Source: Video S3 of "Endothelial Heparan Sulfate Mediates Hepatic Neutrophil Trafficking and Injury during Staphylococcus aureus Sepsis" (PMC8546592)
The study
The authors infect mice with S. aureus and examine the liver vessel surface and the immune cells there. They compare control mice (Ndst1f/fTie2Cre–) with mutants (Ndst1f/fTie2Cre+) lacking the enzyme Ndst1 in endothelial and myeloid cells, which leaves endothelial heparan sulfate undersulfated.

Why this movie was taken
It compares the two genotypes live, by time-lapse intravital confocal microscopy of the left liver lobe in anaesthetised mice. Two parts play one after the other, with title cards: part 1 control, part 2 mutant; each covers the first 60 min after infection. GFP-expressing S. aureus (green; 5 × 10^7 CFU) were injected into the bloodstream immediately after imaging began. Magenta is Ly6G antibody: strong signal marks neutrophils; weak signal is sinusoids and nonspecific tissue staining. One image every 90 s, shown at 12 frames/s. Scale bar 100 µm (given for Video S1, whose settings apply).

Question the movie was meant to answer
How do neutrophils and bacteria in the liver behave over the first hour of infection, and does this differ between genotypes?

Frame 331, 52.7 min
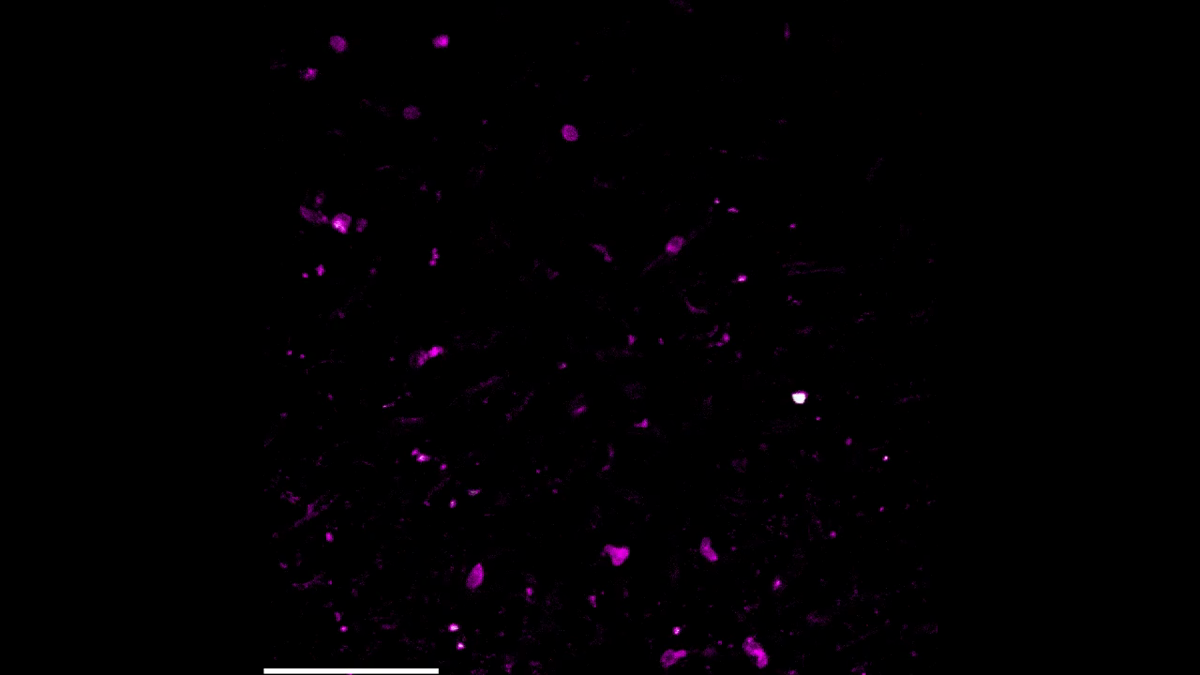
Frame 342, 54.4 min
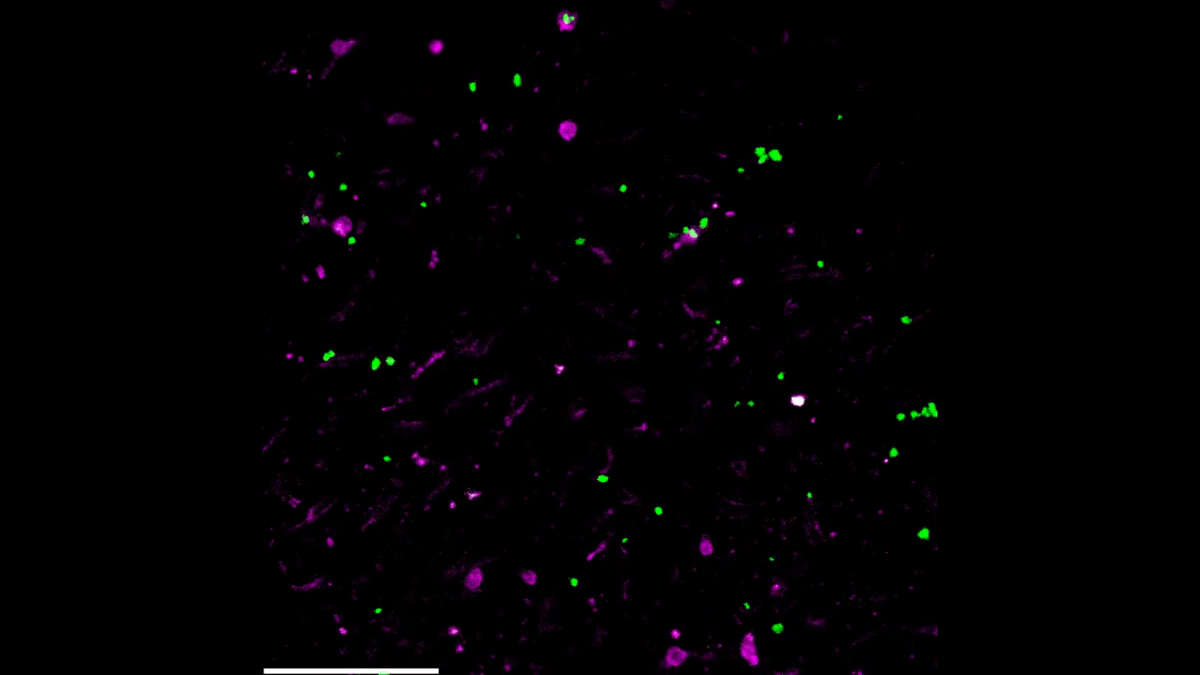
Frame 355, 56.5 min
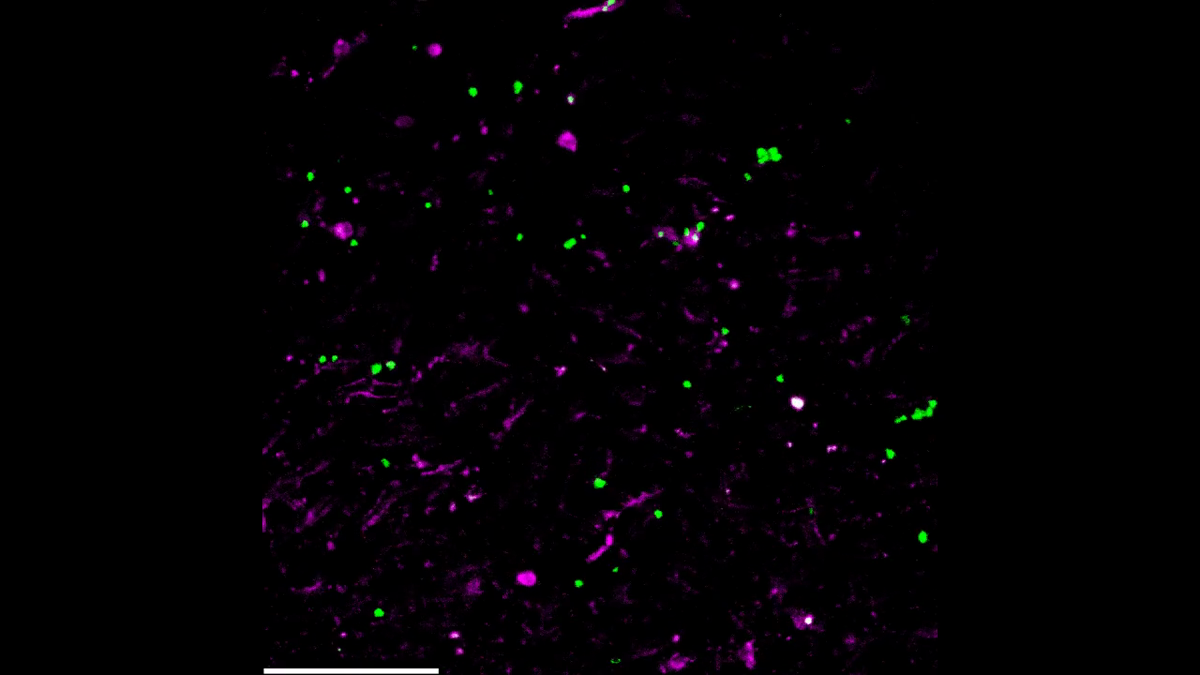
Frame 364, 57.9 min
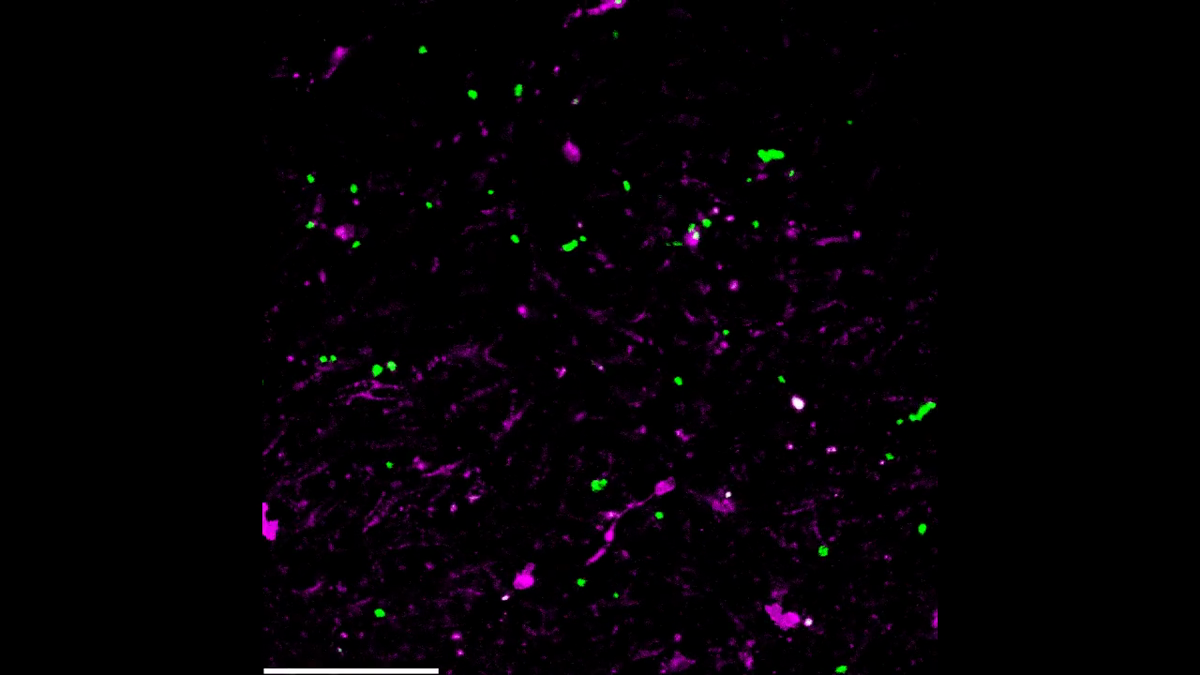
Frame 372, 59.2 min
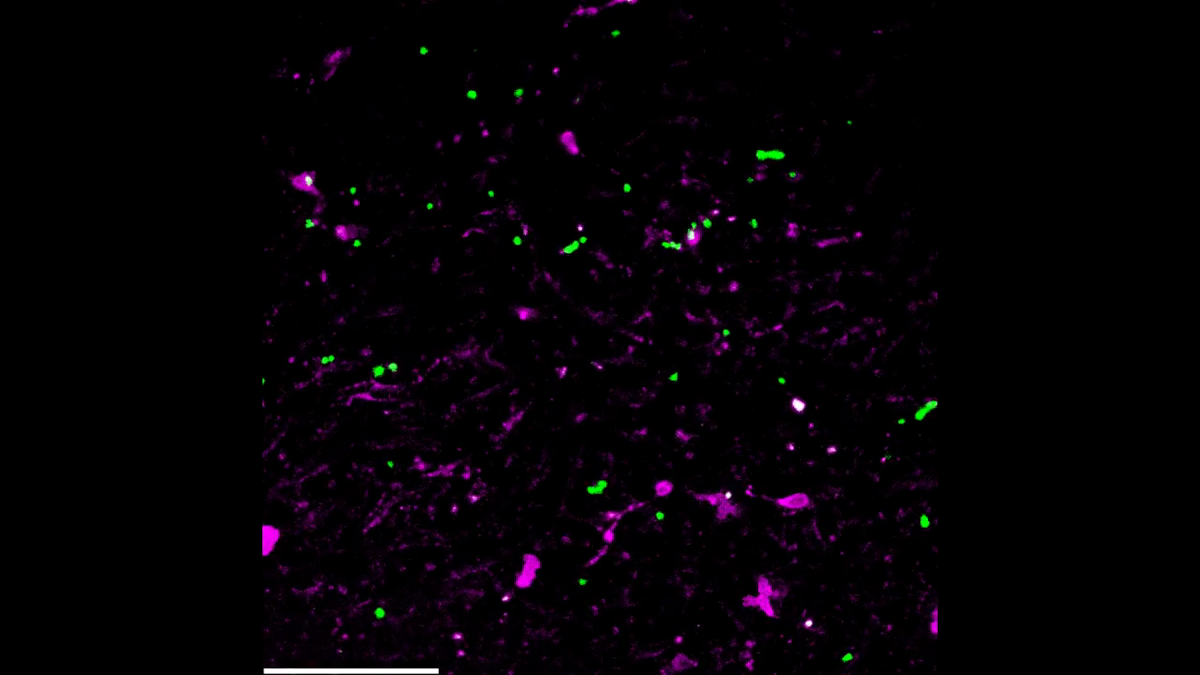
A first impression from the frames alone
A neutrophil present before infection becomes a lasting hub ringed by separate bacterial foci. Seen: the cell is in place before GFP appears (52.7 min), gains bacteria at one end (53.1 min), and by 54.4 min its body lies about 10 µm nearer that end, next to a second focus that stayed still. It then remains for roughly 20 min real time or more with several foci in and around it, including a short row trailing to one side at 59.2–59.5 min. The foci stay discrete instead of merging into one load. Inference: a resident neutrophil may move to nearby bacteria and then anchor more of them, on its surface, on extracellular material such as DNA, or on a hidden Kupffer cell.

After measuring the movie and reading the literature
A neutrophil carries bacteria, then parts from them
In one infected mouse liver, one neutrophil already in place gathered bacteria and moved about 10 µm with them to a nearby bacterial spot; half an hour later the bacteria shifted off it into that spot, but whether an unseen cell took them could not be tested.

Three tests this idea needs are missing. The movie has no Kupffer-cell label, no depth information in the rendered images, and I ran no blinded census of every neutrophil. What follows is therefore one described sequence, with an inferred cause.

The first reader saw a neutrophil, in place before infection, become a lasting centre ringed by separate bacterial spots. Its start is real. The cell precedes the bacteria, a focus appears at its edge in the next image, and the two move together by 9-12 µm over about 7.5 minutes until they lie beside another focus. Several foci stay near it until about 27 minutes. A cluster of three or more was found there at two of five sampled times.

The claim that the foci stay separate is wrong. Between about 34 and 39 minutes they shift off the neutrophil and join the neighbouring focus. Overlap with strong Ly6G falls from 0.36 to 0.06 and later to zero, while the visible body is at its largest. A stable double-coloured spot does not lose overlap. A plane jump at frame 377 hides the fate of the side row, but comes six or more images before the merging.

This whole sequence was seen in 1 of 10 sites viewed closely, which were chosen because overlap changed. Among five neutrophils with associated cargo, two ended apart from it and three did not. The second separation, in Video S1, is weak: the bacterial object jumps, overlap rebounds, and the field fades. One control neutrophil lost and regained overlap. At two other sites the focus was naked before a neutrophil covered it and was naked again afterwards, which favours passing overlap. GFP area is saturated and not conserved, so it cannot prove transfer.

An unlabelled phagocyte taking or reclaiming the load is my best reading, at about 40%. A Kupffer cell holding the foci throughout, with the neutrophil lying over it, is nearly as likely at about 35%: such cells catch most of these bacteria within a minute, and naked foci coalesce by themselves. Nothing supports a DNA anchor.

The paper reports neutrophils capturing bacteria and moving on; Fig 4 plots counts. I found no release or merging in it. The nearest opened precedent is fungal shuttling from neutrophils to macrophages. What is left as new is one possible bacterial case in mouse liver, to be tested with a Kupffer label, z-stacks and faster imaging.

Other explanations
1) A Kupffer cell held the foci all along and the neutrophil lay over or probed it: about 35%. For: Kupffer cells catch most MRSA within a minute; naked foci coalesce; in mutant 312,172 and Video S1 522,368 the focus was naked before the neutrophil came, was covered, then was uncovered, which is passing overlap rather than hand-over. Against: joint movement of 9-12 µm in the hub, though a Kupffer process could do this.
2) Surface-bound or released bacteria caught by the neighbour: about 12%. Foci lie at the body edge. GFP area cannot decide, as it is saturated and not conserved.
3) Depth, codec or refocus artefact: about 10%. The f377 jump explains loss of the row; the merging comes 6 or more images later with stable background. But control 829,184 lost and regained overlap (1.0, 0.19, 0.91) and Video S2 690,300 dipped and recovered.
4) Extracellular DNA anchor: about 3%. No label; the opened passages show NETs at 4 h; foci compact. The row is unexplained.
Successive neutrophils: a second lobe passes, but the main body is continuous in every image.

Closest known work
Nearest opened: PMC6746390 (passages): live neutrophils shuttle fungal spores to macrophages by tethered contact in zebrafish, and zymosan between mouse cells in vitro. Same: possible direction, donor persists. Differs: labelled recipient, fungus and beta-glucan signal; here bacteria, mouse liver, recipient unseen. Left as new: one possible bacterial case in mouse liver, unproven.
PMC4389265 (opened): Kupffer cells catch MRSA at once; neutrophils from 1 h, NETs later; no transfer in the passages read.
PMC13722319 (opened; review): neutrophils gather around infected Kupffer cells, which explains co-location; no transfer from neutrophils in the passages read.
PMC8546592 (source, opened): neutrophils capture and carry S. aureus; no release found.
PMC5064327, PMC8078660 (abstracts only): efferocytosis and neutrophil niche in S. aureus infection; not opened.

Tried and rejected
Lasting hub of discrete foci: rejected, foci merge after f386. Row as scaffold: untestable after the f377 jump. Ly6G shrinkage as neutrophil death: rejected, another neutrophil dims too. GFP conservation as proof of transfer: rejected, area is saturated and varies. Mutant 312,172 and Video S1 522,368 as hand-overs: withdrawn, the foci were naked first. Control 633,249 as a repeat: withdrawn, overlap rises 0.23 to 0.78 and ends at 0.30. Video S1 522,368 overlap values include a separate bright spot present from the start. Genotype effect: not claimed. Not run: blinded census of all neutrophils.

